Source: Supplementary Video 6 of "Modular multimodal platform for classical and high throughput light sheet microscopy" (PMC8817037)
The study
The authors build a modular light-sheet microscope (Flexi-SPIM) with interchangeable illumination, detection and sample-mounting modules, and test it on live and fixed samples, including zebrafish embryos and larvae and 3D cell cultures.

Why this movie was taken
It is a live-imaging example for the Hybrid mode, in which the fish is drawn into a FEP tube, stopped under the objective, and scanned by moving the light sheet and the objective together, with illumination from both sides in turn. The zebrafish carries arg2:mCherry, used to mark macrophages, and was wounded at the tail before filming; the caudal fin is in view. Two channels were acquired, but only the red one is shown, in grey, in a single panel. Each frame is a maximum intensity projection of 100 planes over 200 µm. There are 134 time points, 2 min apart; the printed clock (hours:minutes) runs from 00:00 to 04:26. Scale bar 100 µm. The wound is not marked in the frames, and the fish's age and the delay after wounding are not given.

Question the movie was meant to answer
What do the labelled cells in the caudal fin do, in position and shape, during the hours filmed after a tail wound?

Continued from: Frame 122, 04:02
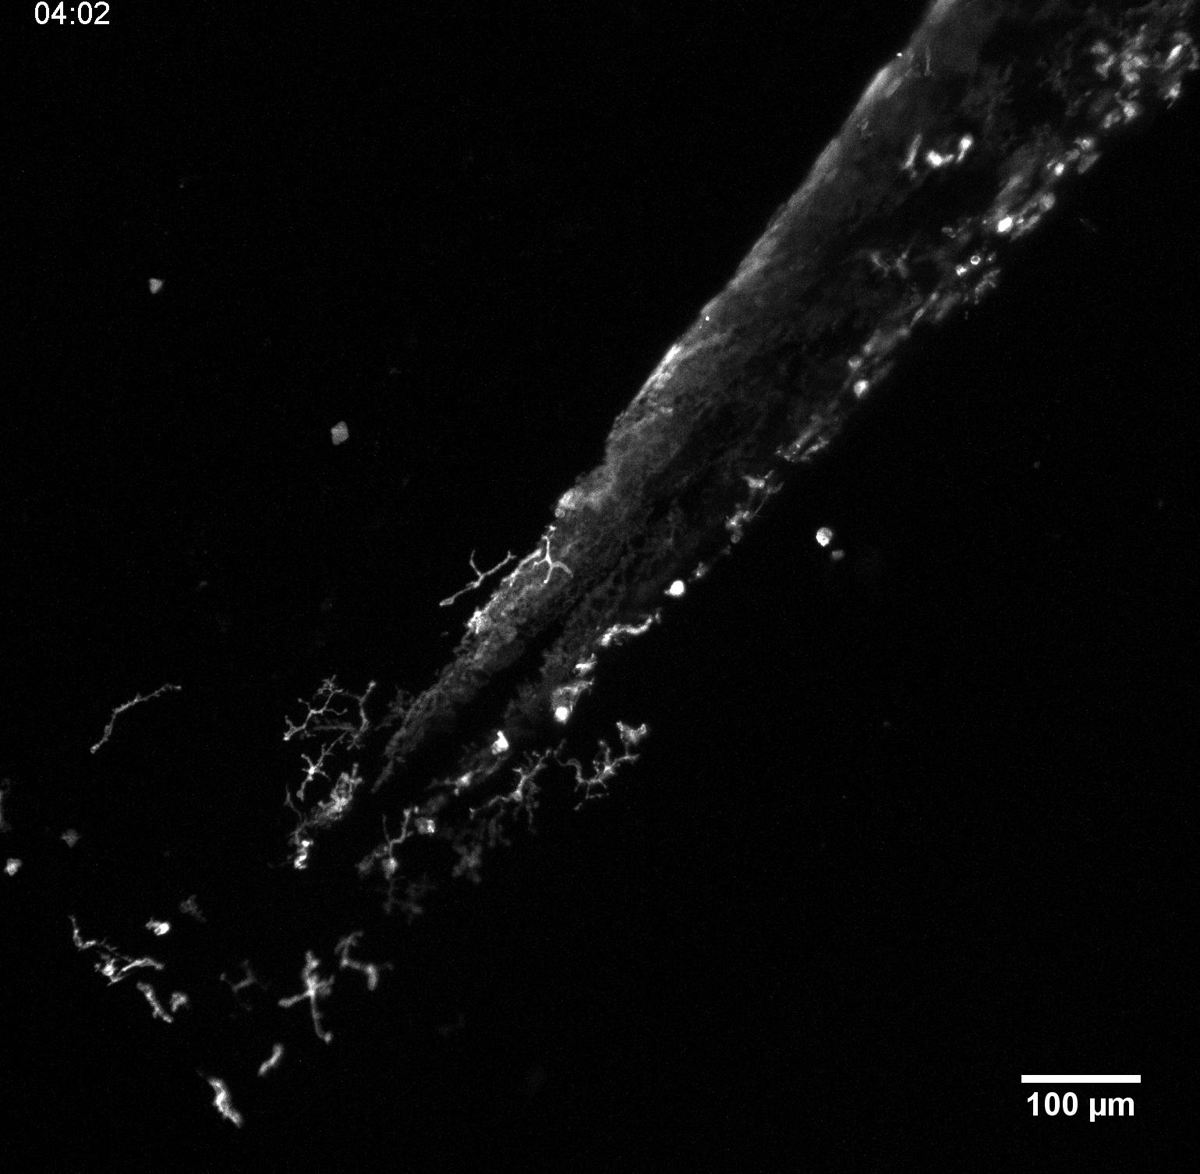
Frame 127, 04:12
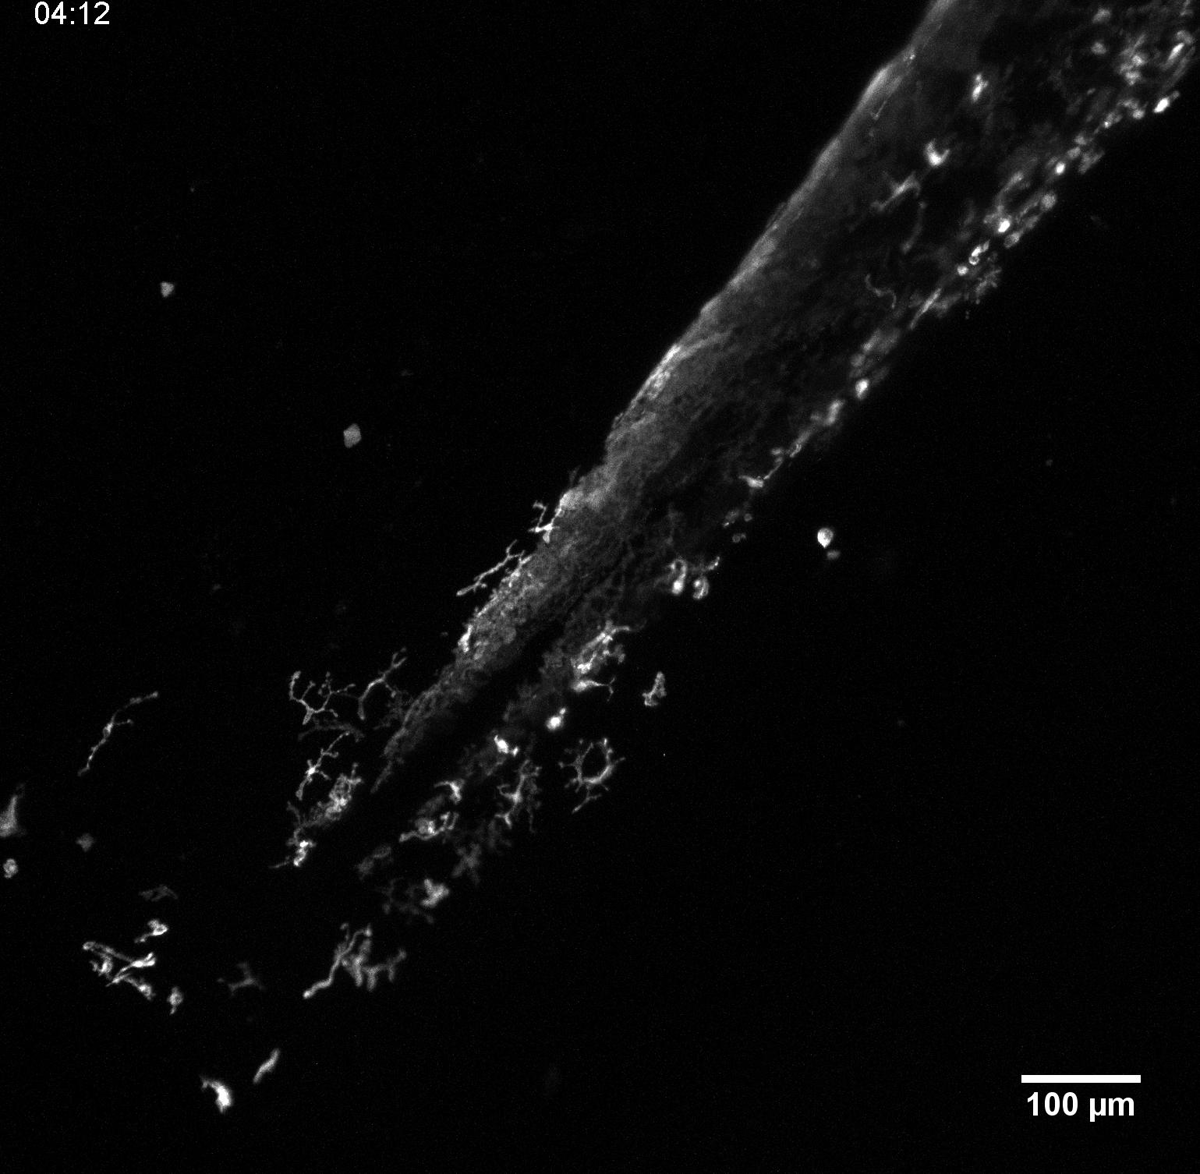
Macrophages that had overlapped now part and move off while others meet. Beside the ventral trunk, a compact body separates from the star-shaped cell by 04:08 and ends about 40 µm headward. The star-shaped cell stays, and its arms and an adjoining branched body outline an open ring by 04:12, so a ring can form without an obvious engulfed body. Nearer the trunk tip, a compact macrophage leaves its branched neighbour and crawls about 40 µm into the ventral fin.

Ventral to the margin row, the macrophage that had crawled off by 03:50 withdraws its ventral arm, and its signal merges with the former rod-shaped cell's by 04:08, leaving one long distal process. Along the trunk, the cell that rounded up at 03:56 regrows a curled arm, and a neighbour seen just headward arrives and curls beside it by 04:12. No dark bar, lengthening or splitting was seen, so this rounding reversed without division.

The slender dorsal macrophage shifts about 20 µm distally as its headward end retracts, so its headward extension was exploratory. The margin row remains, its ventral-most cell shortening. Clumped trunk cells spread into separate bodies, further weakening the vacuole reading.

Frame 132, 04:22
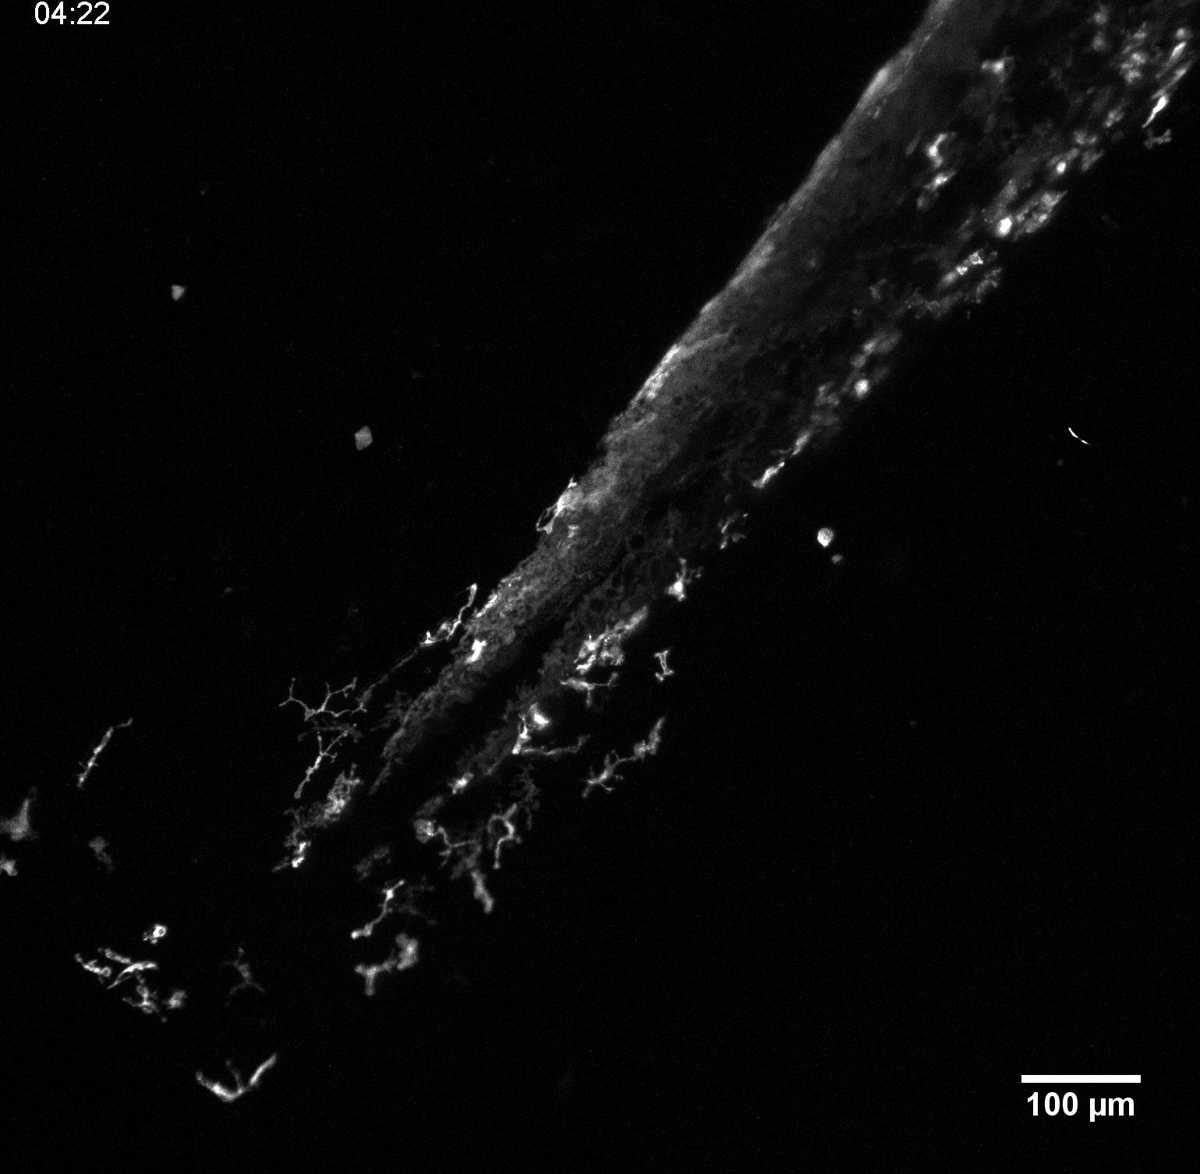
Macrophages touching or overlapping explain several odd shapes this interval. Beside the ventral trunk, the star-shaped cell's ring opens by 04:16 and by 04:18 gives two branched bodies, one reaching trunkward, so two cells had formed it. Ventral to the margin row, the merged pair likewise briefly outlines a ring at 04:18, then resolves into two cells by 04:20.

The macrophage that had curled beside the rounded trunk cell leaves the trunk edge and crawls about 65 µm distally into the ventral fin between 04:14 and 04:22, at about 8 µm/min. Its approach puts two bodies headward of the star by 04:18 where there had been one, with no division. The other body, already there, joins the star's extended arm at 04:20, making a continuous signal about 100 µm long.

Dorsal to the trunk, a branched macrophage thins into a process about 70 µm long, reaching a trunk-side neighbour by 04:18, probably actin-led protrusion with a slow rear. The slender dorsal fin cell shortens to about 65 µm as its headward end keeps retracting. At the row's ventral end, two cells meet by 04:16 and stay joined in a V: retention persists without new recruitment.

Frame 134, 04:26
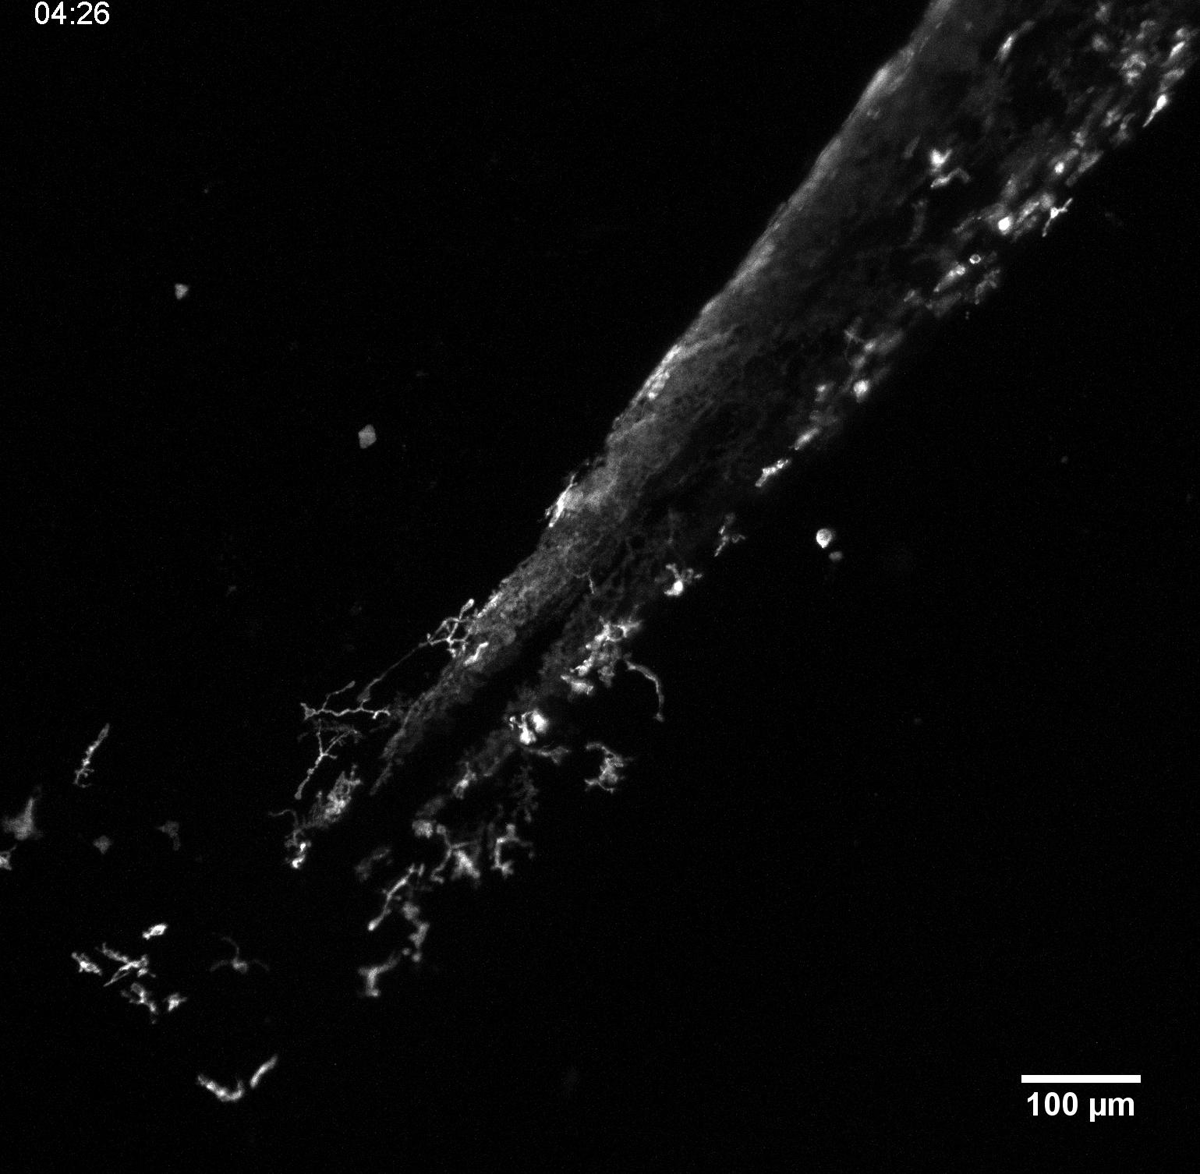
Macrophages end the movie still reshaping and trading contacts, with no sign of gathering at the presumed wound. In the ventral fin, the cell that had crawled in from the trunk edge stretches within 4 minutes into a curved process about 60 µm long that meets the trunk-side cluster. Just distally, the long branched signal shortens from about 80 to 40 µm as its headward end pulls in, probably by actomyosin contraction, though parting of overlapping cells is possible. Nearer the trunk tip, a finger-like front retracts into a spread body by 04:24.

At the row's ventral end, the V separates into two cells by 04:24, so the contact noted at 04:22 did not last. The slender dorsal cell keeps shortening, to about 55 µm. A dim body just inside the margin at 04:24 has come from the row's dorsal end within minutes, so it is another faint, fast cell crossing the fin rather than one rising into view.

Over these 4.4 hours, the labelled macrophages mostly combine partial retention near the margin with reversible, local patrol; one labelled cell divides, and faint, fast cells, perhaps neutrophils, pass through. Earlier recruitment and inflammatory state remain untested.

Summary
Macrophages in the wounded fin combine loose retention near the presumed margin with local patrol. At 00:00 they already form a row about 240 µm long there, so recruitment may have preceded filming. Nearer the trunk, branched cells probe with their arms while compact ones crawl, probably by actin-driven protrusion and actomyosin retraction. By 00:28 crawlers share no heading. A ventral fin cell rounds up by 00:38, shows a dark bar like a metaphase plate, lengthens at 00:44 and becomes two branched daughters by 01:02: a cell division. The row's contacts break and re-form from 02:06 to 02:22; from about 02:42 it thins, some cells leave headward, and another crawls about 60 µm along the margin by 04:00. Labelled cells occupy about 90% of the row's length at 00:00 and about 60% at 04:26, so retention is partial. Faint, compact cells cross the same zone at 15–20 µm/min from 01:42 onward; they may be neutrophils. Other rings, mergers and splits are better explained by touching or overlapping cells.

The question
The movie answers this partly. Labelled cells alternate between branched, elongated and compact shapes; one rounding ends in division (00:36–01:02), while another reverses without it (03:56–04:12). Most bright cells patrol locally in varied directions, some at 4–8 µm/min. Cells persist along the presumed margin (00:00, 01:22), but the row is broken at 03:50 and sparser at 04:26; no net gathering is visible. The movie cannot show initial recruitment, what triggers these movements or whether cells engulf debris: the wound is unmarked, its timing unknown, and there is no unwounded control. Nor does the reporter prove identity: in another arg2 line it labels ionocytes at rest and mainly neutrophils soon after tail wounding (PMC10163355). Projection makes some contacts uncertain.

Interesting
One branched cell rounds, divides and regrows arms within about 25 minutes, and a daughter soon crawls to the trunk edge. Local proliferation could therefore add to the labelled population alongside recruitment. Confident of the division, unsure that the wound matters; count divisions with a nuclear marker in wounded and unwounded fins.

Two kinds of movement share the fin: branched cells at 4–8 µm/min and faint, amoeboid ones at 15–20 µm/min that pass the row without stopping. The second may be neutrophils with weak arg2 expression. Confident of the speed difference, moderately sure of the identity; repeat with separate neutrophil and macrophage reporters.

The margin row keeps its place while losing contacts and members, and one bright cell travels alongside it at 03:50–04:00. Macrophages may be confined to a zone by matrix or a weak local cue rather than anchored individually. Moderately sure; track photoconverted cells in 3D with labelled matrix, and inhibit candidate chemokine receptors.

